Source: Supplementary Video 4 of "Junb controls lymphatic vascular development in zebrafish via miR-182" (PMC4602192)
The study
The authors inject zebrafish embryos at the one- or two-cell stage with morpholinos that block translation of junba and junbb, the two zebrafish counterparts of mammalian Junb, and examine vessel development in the living embryos.

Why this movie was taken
It is part of a set of heart recordings accompanying the vessel analysis, with separate movies for control, single-knockdown and double-knockdown embryos. This one shows the heart region of a representative living embryo at 48 hours post fertilization (hpf), injected with junba-MO1 + junbb-MO1 (2 ng each in the related figure). The single panel is a transmitted-light view with no fluorescent signal displayed; the related figure uses the Tg(fli1:EGFP)y1 line, but the line is not stated for this movie. No clock or scale bar is visible in the frames provided, and frame interval and pixel size are not given. The file has 282 frames, about 177 of them distinct, so some are repeats.

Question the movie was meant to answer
What do the heart and its beating look like in a 48 hpf embryo with both junb genes knocked down?

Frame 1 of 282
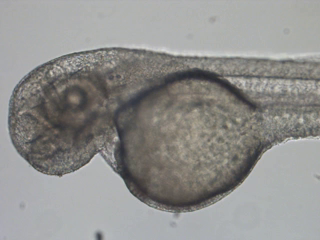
The heart of this embryo lies in the narrow wedge between the underside of the head and the front of the yolk, where the close-up shows pale tissue under a thin, flat body wall. In zebrafish at 48 hpf the heart is normally a looping tube with two chambers. Pacemaker cells at the inflow end start each wave of excitation, the atrium contracts and then the ventricle, usually two to three times a second. Blood returning over the yolk is thus pushed into the aortic arches. Junb is an AP-1 transcription factor, and with both zebrafish counterparts knocked down, vessel defects could be secondary to a failing pump; the movie tests whether this heart is formed and beating.

A single frame cannot show contraction, and overlying tissue hides the chamber borders, so rhythm and looping remain open. The pericardial region is not ballooned, which argues against the marked oedema that often accompanies heart failure or morpholino toxicity. Eye with lens, ear with otoliths, notochord and a clear, intact yolk are all present, so the embryo is not grossly degenerating. The eye is paler than expected at 48 hpf, probably from a pigment blocker, though delayed development is possible.

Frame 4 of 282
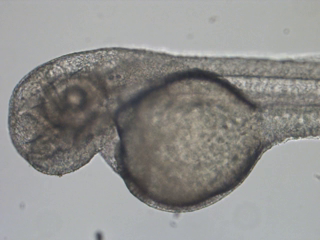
The heart wall is moving, so the heart of this double-knockdown embryo is contractile at this stage. In the wedge ahead of the yolk, the clear streaks and bright patch seen before give way within three frames to more even, granular tissue. Over the same steps the dark bulge on the yolk face turns paler, most at frame 3, and a narrow clear slit appears above it along the yolk front. The eye, ear and yolk outline hold still, so this is not a twitch of the whole embryo. The likeliest reading is that an inflow chamber on the yolk face is emptying while the chamber in the lower wedge fills, though a swing of the looped tube could look similar.

Blood is already circulating. Just beneath the notochord, fine cell-sized texture moves tailward in an upper stream and headward in a lower one, as expected for the dorsal aorta and cardinal vein, and similar texture flickers over the front of the yolk, where venous blood returns. The outer body wall barely moves, as expected if volume is only redistributed inside the pericardial cavity. Rhythm still needs the motion to reverse and repeat.

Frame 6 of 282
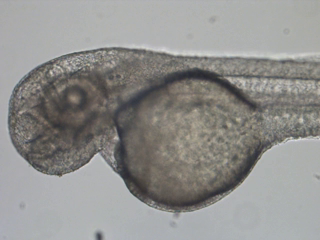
The heart appears to be moving into the next phase of its beat: tissue that filled the lower wedge at frame 4 is starting to pull back from the yolk side. A clear streak reopens there, between the granular tissue and the rounded bulge on the yolk face, and the bulge, paler a moment ago, is dark and sharp-edged again. All of this happens in the last step, because frames 4 and 5 are nearly identical, and repeated frames make that a poor guide to speed.

The darkening bulge is probably the inflow side of the heart, atrium or sinus venosus, taking in blood again before the neighbouring chamber has emptied much. Its outer extent barely changes, so tissue sliding over the yolk remains possible. The clear gap higher up persists and brightens at its lower end, so this is a partial return rather than a full reversal. The back-and-forth change supports a contractile heart. A complete cycle has not yet been seen, and one new image is too little to follow the blood streams through this step.

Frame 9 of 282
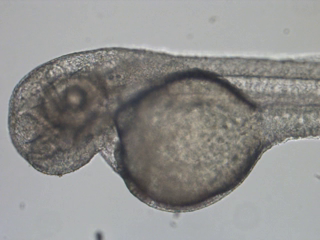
The heart continues to swing back, and the wedge again shows the clear streaks and bright patch described at the start, so the heart may be close to completing one cycle. Granular tissue in the lower wedge gives way to brighter streaks between the body wall and the bulge, while the narrow slit along the upper yolk face fades at its top and leaves a broader bright patch below. The likeliest cause is that the chamber occupying the lower wedge has contracted and narrowed, letting clear pericardial fluid or thinner tissue fill the space.

The bulge stays dark with nearly the same front edge, so it remains full, or at rest, while its neighbour empties. Opposite volume changes in two neighbouring regions suit two chambers working in turn, although a shift of the whole loop is not excluded. The head, yolk and flat pericardial wall stay still, supporting intrinsic heart motion. Blood-cell texture keeps changing over the front of the yolk and beneath the notochord, but two new images are too few to read its direction in this step. The cycle must repeat to establish rhythm.

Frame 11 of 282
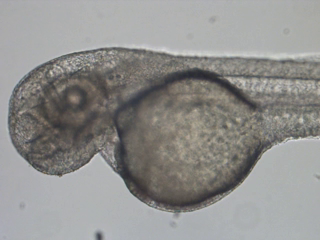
The heart seems to be starting another swing like the one seen by frame 4, though so far the change is modest. The lower wedge is losing its bright streaks and becoming more evenly grey, while the bright patch where the bulge meets the yolk face shrinks to a small rounded spot. Deeper in, toward the head, a darker rounded area has become more distinct. The chamber in the lower wedge is probably beginning to refill, displacing clear fluid, while another part of the loop thickens or shifts near the head.

The bulge on the yolk face is still dark and keeps its front edge. If it is the inflow chamber, it has not yet emptied in this new cycle; its brief paling at frame 3 argues against fixed yolk-surface tissue. Head, yolk and pericardial wall stay still. Over these first eleven frames the cells beneath the notochord move tailward in the aorta and headward in the vein, so the heart is driving a circulation. A second swing would support repeated beating, but it is not yet complete enough to establish rhythm.

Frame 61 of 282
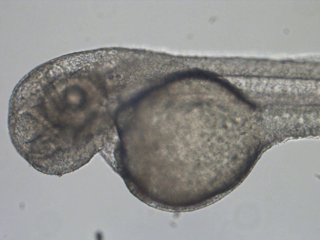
The heart of this double-knockdown embryo keeps beating, and the repeat that earlier notes were waiting for is now visible. In the latest beat, tissue fills the lower wedge by about frames 56 to 57 as a narrow clear slit opens along the upper yolk face, then the wedge clears and the broader bright patch returns by frame 61, the same order as in the opening frames. One cycle takes about 10.7 file frames and no beat is dropped since the start, which fits a steady pacemaker. If the file plays in real time at 25–30 frames per second, the rate would be about 2.3–2.8 beats per second, near the 137 ± 8 per minute reported at 48 hpf [PMC13262856], but the true interval is unknown.

The heart is also pumping. Beneath the notochord, blood cells run tailward in the aorta and headward in the vein, and the aortic cells speed up each time tissue withdraws from the lower wedge. That wedge chamber is therefore probably the ventricle, filling and then ejecting. The bulge on the yolk face pales as the ventricle fills, then darkens again before it empties, as an atrium or sinus venosus would. The flat pericardial wall argues against severe pump failure; stroke volume is unmeasured.

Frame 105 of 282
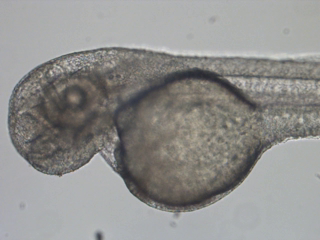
The heart of this double-knockdown embryo is still beating at the same pace, about 10.7 file frames per beat, with no sign of fading. Four beats take about 43 frames, so frame 105 falls only slightly later in the cycle than frame 61, and the beats between are evenly spaced and of similar size.

The latest beat shows the order well. By frame 98 the bulge on the yolk face has turned pale as even, granular tissue fills the lower wedge, and the clear slit then stands open above it. By frame 102 the bulge is dark again while the wedge is still full, and only then, through frames 104 and 105, does the wedge clear and the bright patch return. This suits an atrium or sinus venosus emptying into a ventricle and starting to refill before the ventricle contracts, although chamber walls are not resolved and tissue sliding across the yolk could contribute.

Aortic cells beneath the notochord again move tailward fastest as the wedge clears, while venous cells stream headward, so these contractions are ejecting blood. The pericardium remains flat.

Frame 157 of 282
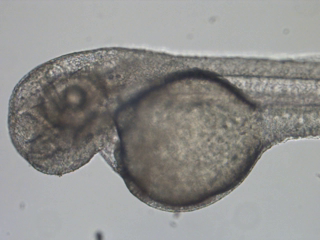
The double-knockdown heart still beats at the same pace, one cycle in about 10.7 file frames, and no beat is dropped since frame 105. In the latest cycle the wedge fills and the slit opens along the upper yolk face by about frame 152, stays for a few frames, and closes back into the bright patch by frame 157. Such a preserved sequence suggests that excitation still spreads through the muscle in a stable pattern.

The bulge again turns pale as the wedge fills and is dark again by frame 156, before the wedge has cleared fully, which fits an inflow chamber emptying and refilling ahead of ventricular contraction; sliding tissue remains possible.

Blood keeps circulating: cells run tailward in the aorta, surging as the lower wedge clears, and return headward in the vein and over the front of the yolk. The pericardial wall stays flat and the yolk and head are unchanged. A vessel defect in such embryos would therefore be hard to blame on a stopped heart or absent flow, but weaker output could still contribute, because the volume pumped is not measured.

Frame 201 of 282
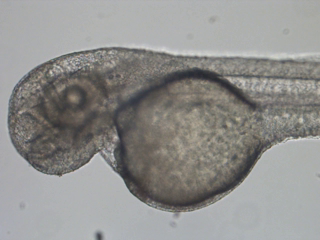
The double-knockdown heart keeps beating at the same pace, about 10.7 file frames per beat, and its tissue looks unchanged since frame 157. In the latest cycle the lower wedge turns even and granular abruptly by frame 194 while the bulge on the yolk face pales. The slit along the upper yolk face is then open, the bulge is dark again by frame 198, and the wedge clears as the bright patch returns. All beats since frame 157 are present and evenly spaced, which supports a steady pacemaker without visible slowing.

The bulge's recovery before the wedge clears is best explained by an inflow chamber refilling after emptying, with tissue sliding as the alternative. Only six or seven distinct images cover each beat, too few to measure how fast the muscle shortens or to time the atrioventricular delay.

Aortic cells still move tailward, fastest as the wedge clears, and venous cells still return headward, so each contraction probably ejects blood from a ventricle in the wedge. The pericardial wall remains flat, with no fluid visibly building up. Stroke volume remains unknown.

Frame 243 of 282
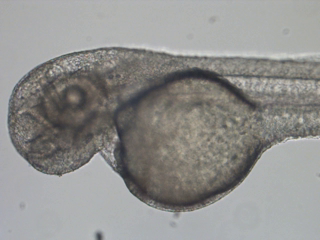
The double-knockdown heart is still beating at about 10.7 file frames per beat, and neither its tissue nor the pericardium has visibly changed since frame 201. In the latest cycle the bulge on the yolk face is pale and the lower wedge full from about frame 237. The narrow clear slit is distinct by frame 238, the bulge is dark again by frame 240, and the wedge then clears as the bright patch returns by frame 243. The preserved order and even spacing of every beat since frame 201 suggest that the pacemaker and the spread of excitation remain stable, with no sign of the muscle tiring.

The bulge's recovery still fits an inflow chamber refilling, but tissue sliding across the yolk remains possible. Blood is visibly returning: fine texture flickers continuously over the front of the yolk but not over its rear, as expected for cells spreading across it toward the heart, although their direction there is not resolved. In the trunk the vein runs headward and the aorta tailward, with the aortic surge again following the wedge's clearing. The flat pericardial wall argues against fluid accumulation, while stroke volume remains unmeasured.

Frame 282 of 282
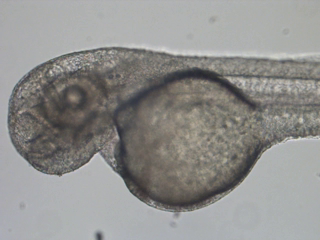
The double-knockdown heart is still beating at the end of the recording, at the same pace as at the start, about 10.7 file frames per beat. The narrow slit along the upper yolk face is open again by about frame 280, some 42 to 43 frames after it stood open at frame 238, as four even beats would give.

The movie ends in the opposite phase from frame 243: even, granular tissue fills the lower wedge while the bulge on the yolk face is paler. The inflow chamber has probably just emptied into a ventricle lying in the wedge, since the aortic cells run slowly at this phase of the beat and surge when the wedge clears. Chamber walls are not resolved, so some swing of the whole loop may add to the picture.

The pericardium has stayed flat throughout, and blood still runs tailward in the aorta, headward in the vein and over the front of the yolk. This embryo thus shows sustained, regular, ejecting contraction without obvious oedema. That makes gross heart failure an unlikely cause of any vessel defect here, but output was not measured, and subtle cardiac effects need comparison with controls.

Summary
The double-knockdown heart beats continuously between the head and the front of the yolk, and it drives a visible circulation. In each beat a dark bulge on the yolk face turns pale as even, granular tissue fills the lower wedge. The bulge then darkens again, and after that the wedge clears. In the opening beat the wedge is full by frame 4 and has cleared by frame 9. Beneath the notochord, blood cells run tailward in the aorta and headward in the vein. Aortic cells move slowly while the wedge is full and surge as it clears, so the wedge chamber is probably the ventricle and the bulge an atrium or sinus venosus. Cell-sized texture also flickers over the front of the yolk, where blood returns to the heart.

The movie covers about 26.5 beats, 10.7 file frames apart, with no dropped beats, slowing or loss of excursion through frame 282. The pericardial wall stays flat. Chamber walls are not resolved.

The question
The movie answers this largely. This embryo, injected with both morpholinos, has a rhythmic heart that ejects blood, without obvious pericardial oedema. Frames 1, 4 and 9 show the opening beat, and frames 61, 201 and 282 show that it persists. At 25–30 frames per second in real time, the rate would be about 2.3–2.8 beats per second, near the 137 ± 8 per minute reported at 48 hpf [PMC13262856], but the true interval is not given. In the companion movies, which carry a similar share of repeated frames, a beat takes about 12.0 file frames in the control embryo, 11.3 after junba and 12.4 after junbb knockdown. The double-knockdown heart is therefore not slower than these, and aorta and vein streams are visible in the control too.

Looping, stroke volume and ejection fraction cannot be judged. Knockdown efficiency is not visible, and one embryo per condition cannot show that cardiac function is normal. Gross pump failure or absent circulation is nevertheless an unlikely cause of any vessel defect here.

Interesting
1. The bulge pales as the lower wedge fills, and aortic cells accelerate as the wedge clears. This fits atrium-to-ventricle transfer followed by ejection. Confidence is high for the timing, moderate for the ventricle and lower for the bulge. High-speed imaging of a myocardial reporter with labelled blood cells would settle it.

2. Rhythm and excursion are nearly constant, suggesting that pacemaking and excitation–contraction coupling tolerate this knockdown. Confidence is high for regular motion and low for the molecular inference, because residual or maternal Junb may remain. Calcium imaging, timed recordings and junba/junbb mutants, compared with controls, would test it.

3. The head is strongly flexed over a large, rounded yolk, which looks roughly 1.4 times as deep as in the control embryo if the magnification is the same. This may reflect mild developmental delay, which could itself affect vessels. Confidence is low, since orientation matters and one embryo is compared; the pale eye is no evidence, because the control eye is similarly pale. Head–trunk angle and somite-based staging of sibling controls, with mRNA rescue, would test it.

